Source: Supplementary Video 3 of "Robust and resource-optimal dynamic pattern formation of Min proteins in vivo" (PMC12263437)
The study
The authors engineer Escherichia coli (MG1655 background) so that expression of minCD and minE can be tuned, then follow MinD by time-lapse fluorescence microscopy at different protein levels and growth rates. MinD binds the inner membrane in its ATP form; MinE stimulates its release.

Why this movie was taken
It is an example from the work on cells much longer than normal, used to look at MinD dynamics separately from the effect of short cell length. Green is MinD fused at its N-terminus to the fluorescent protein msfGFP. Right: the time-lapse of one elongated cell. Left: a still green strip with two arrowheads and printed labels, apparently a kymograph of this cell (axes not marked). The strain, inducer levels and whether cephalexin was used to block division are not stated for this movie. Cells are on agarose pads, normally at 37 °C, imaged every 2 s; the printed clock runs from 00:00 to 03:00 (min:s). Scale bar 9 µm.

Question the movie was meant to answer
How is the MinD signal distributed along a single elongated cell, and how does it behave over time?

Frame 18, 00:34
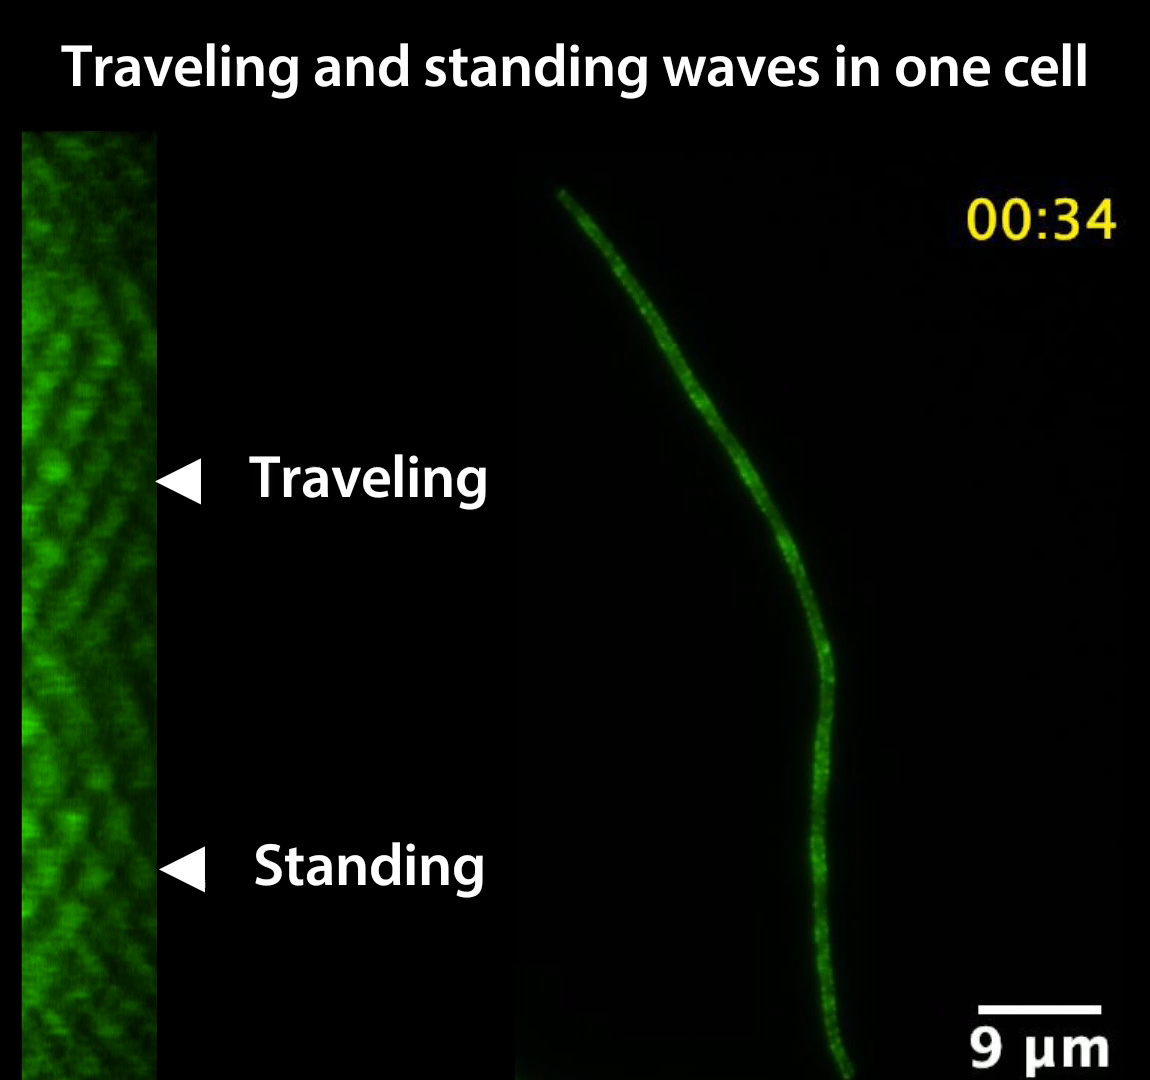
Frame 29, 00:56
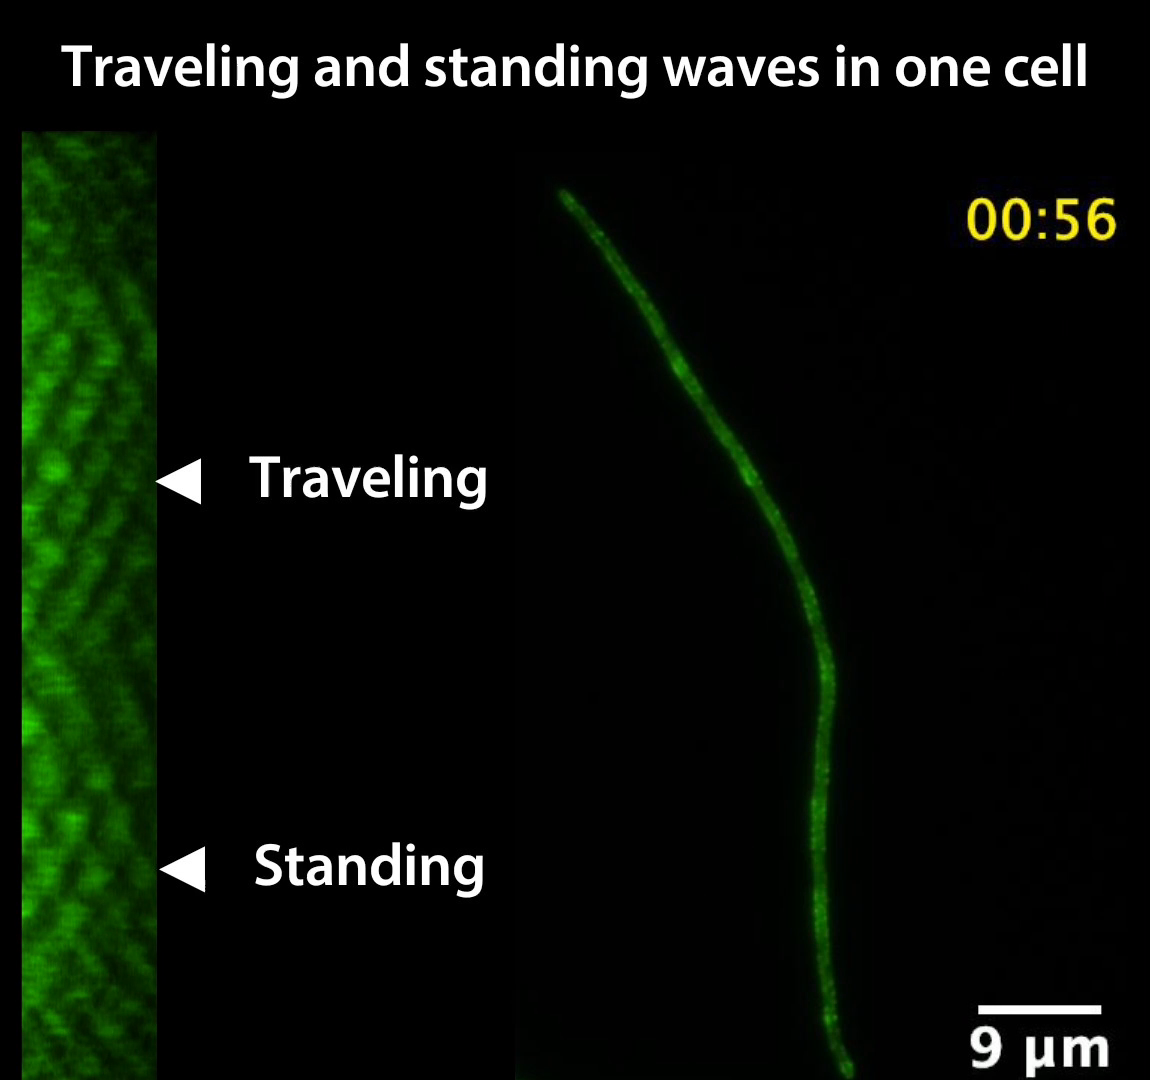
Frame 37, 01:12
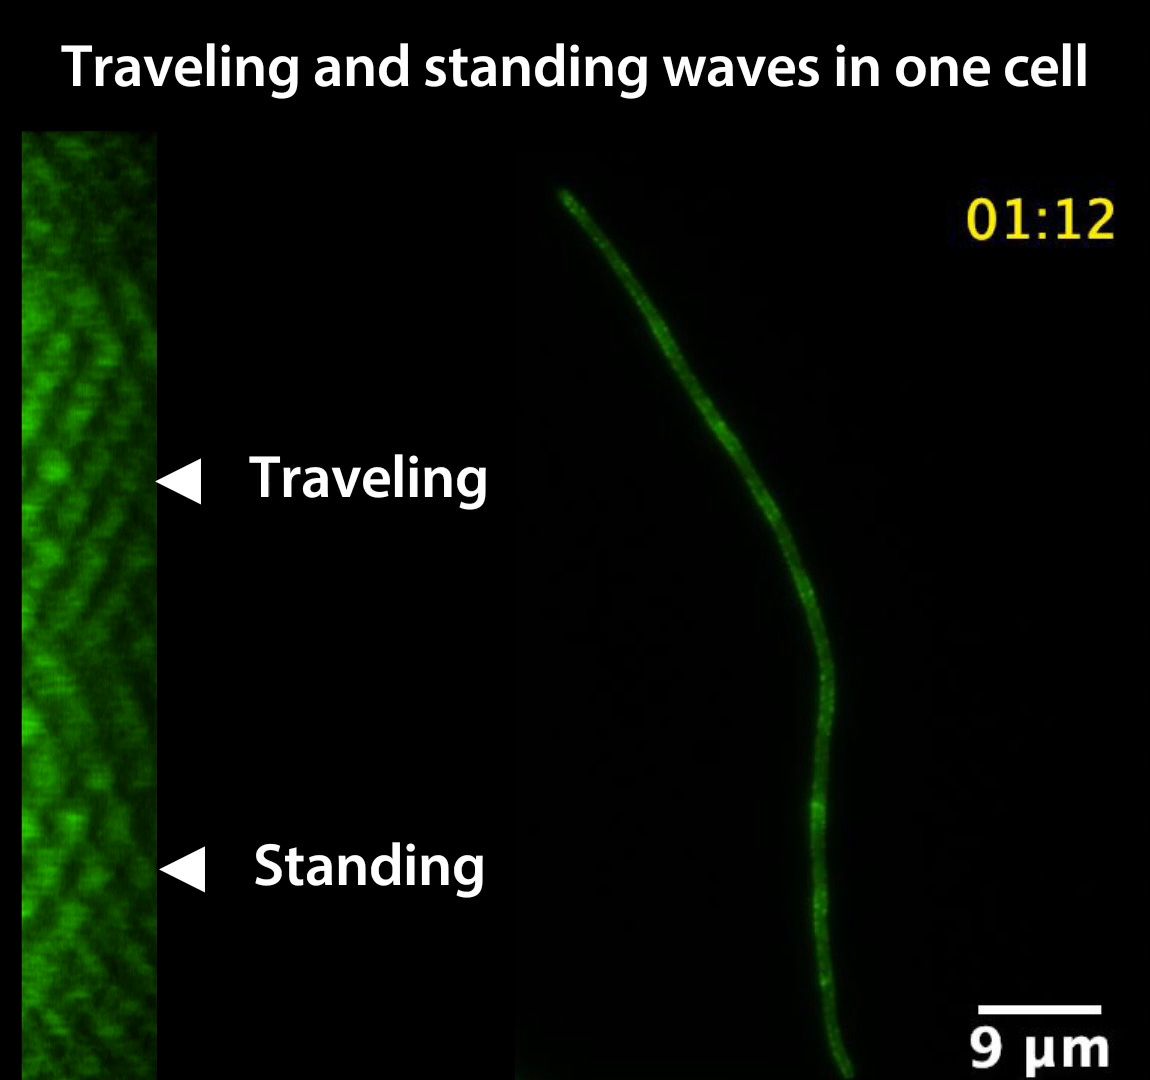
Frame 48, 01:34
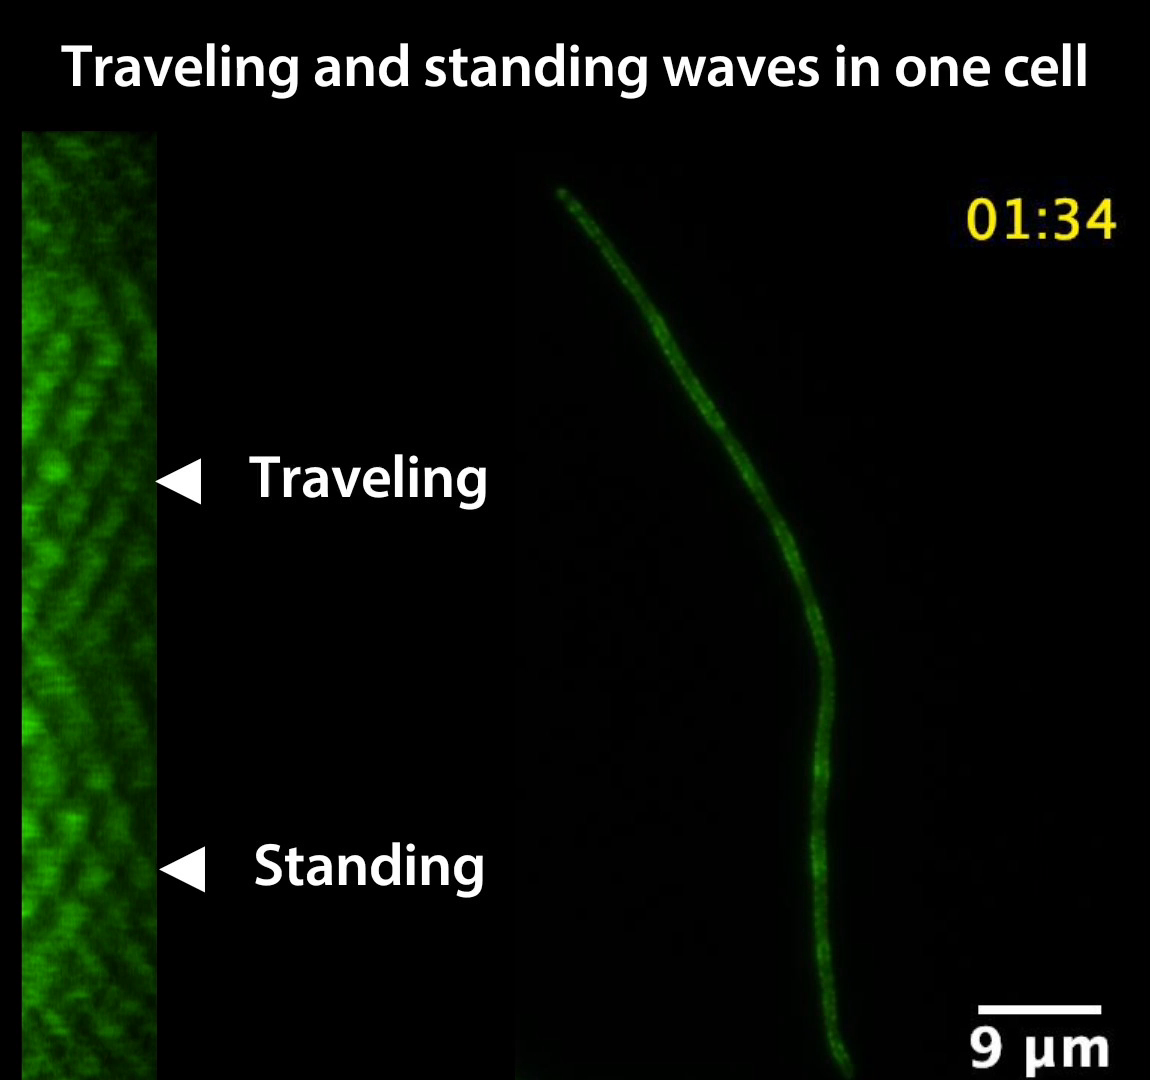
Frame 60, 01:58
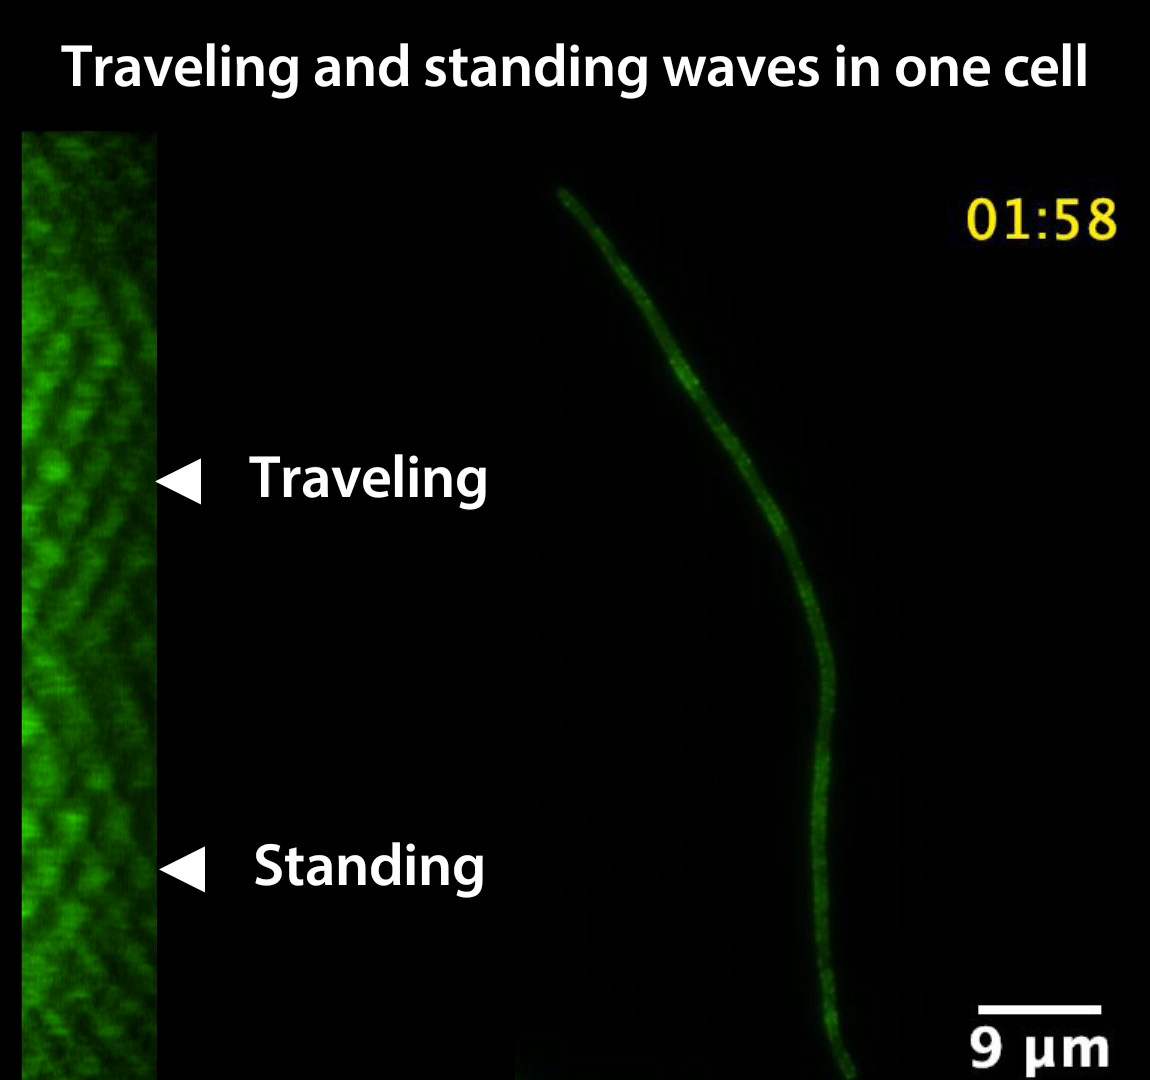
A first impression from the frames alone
An internal stretch, not a pole, sends MinD zones in both directions. Seen: zones above this stretch progress toward the upper pole (clearest 01:12-01:58). Zones formed at it move through the bend toward the lower pole (about 00:24-01:24 and again from about 02:00). At the end, a zone there fades and leaves weak MinD on both sides. Known: the title announces that both wave types coexist, but not a source between them; oscillating reaction-diffusion media can hold phase sources that emit waves both ways. Inference: this stretch may be a long-lived phase source whose local phase leads its neighbours. The final split is dim and uncertain.

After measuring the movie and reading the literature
MinD waves leave one inner spot both ways
In one very long bacterium, bands of the protein MinD spread both up and down from a spot about 39 micrometres from one end for nearly three cycles, which is a wave "source" of the kind the paper's own Methods section describes.

What could not be tested comes first: whether the spot is long-lived (2.8 cycles only), what sets its position (no DNA or membrane marker), and the late split of one zone.

The first reader saw MinD zones leaving an internal stretch of a very long cell in both directions. In this one cell that is correct. I straightened the cell along its midline (72 µm), removed bleaching, and fitted the oscillation, whose best period is about 62-66 s. The phase leads locally at about 39 µm from the upper pole. Above that point the bands move up at about 0.10 µm/s; below it they move down at about 0.13 µm/s. The signs hold in 3 of 3 separate one-minute windows, and the reversal stays between 37.5 and 40.2 µm. It far exceeds frame-shuffled noise, and the authors' own still strip gives the same reversal.

Some results weaken it. Patterns with random phases give a reversal this sharp somewhere along the cell in 8% of cases, and the upward movement is weaker in the last minute. Repetition, not sharpness, makes the case.

The interpretation is supported in its modest form: a place whose phase leads its neighbours. A special pacemaker is not, since the fitted period there is no shorter than elsewhere. The spot coincides with the sharpest bend (38.4-40.8 µm), which suggests pinning. But Video 2 has a clear source near 12 µm while its sharpest bend is at 29.6 µm: one match, one mismatch. Across four other movies, only Video 2 shows a clear source. Video 1, a standing wave, has just a weak short-range reversal; Videos 5 and 7 show no source, but their rhythm is poorly fitted.

The paper already covers the phenomenon. Its Methods say that travelling waves can run in opposite directions in different parts of a cell, producing "source" and "sink" defects. Its simulated 50 µm cell shows such a central source, so no special structure is required. Earlier work on long cells described waves running from one pole to the other. What is left is the position and short persistence of one unlabelled example. Longer recordings of many filaments with a nucleoid marker would show whether sources sit at bends or nucleoid gaps more often than chance.

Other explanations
1. Source pinned by local structure such as the bend or a nucleoid gap (about 15% as a contributor to where it sits; can add to the main explanation). For: 1 of 2 cells with a source has it at the bend (38.4-40.8 µm). Against: 1 of 2 does not (Video 2: source near 12 µm, sharpest bend 29.6 µm); the model makes sources in a uniform cell. There is no DNA or membrane channel, so it cannot be tested here.
2. True pacemaker with a shorter local period (about 5%). Against: no shorter period at 37-41 µm.
3. Chance phase arrangement or a transient seam between travelling and standing regions (about 10%). For: the 8% random-phase result, the short film, and a weak source-like reversal in the standing-wave movie. Against: same signs in 3 of 3 windows.
4. Artefact of drift, bleaching or straightening (under 3%). Against: stable cell, per-frame normalisation, and the same flip in the authors' strip.

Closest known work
Nearest: PMC12263437 (opened; the source paper). Same: opposite travelling waves with source and sink defects, stated and simulated. Left as new: only the position and about 2.8-cycle persistence of one unlabelled source.
PMC3854456 (opened, passages): travelling Min waves in long E. coli cells at elevated protein levels, running from one pole to the other, with occasional direction changes in stochastic simulation; no internal two-way source in the passages read.
PMC5217063 (opened, passages): in vitro travelling waves formed where bands from counter-rotating spirals collide; different geometry.
PMC9883515 (opened, passages): bulk flow sets wave direction in vitro; no source defect in the passages read.
PMC9177070 and PMC8175580: seen in search only, not opened.

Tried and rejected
Bend as a general cause: in Video 2 source and bend are about 17 µm apart. Faster local oscillator: no shorter period at the spot. Wandering reversal point: stays within 37.5-40.2 µm. Cell motion: excluded. Intensity anomaly at the spot: mean signal 50-51, like its neighbours. Flip size alone: not decisive (8% under the random-phase null; between 95% and 99% of the shuffle null), so an amplitude-aware shuffle was added. Shuffling rules out noise, not a transient phase arrangement. Other reversals: a sink-like one at about 14-20 µm moves downward over the movie; directions at 48-60 µm are weak and change sign, as expected for the labelled standing region.

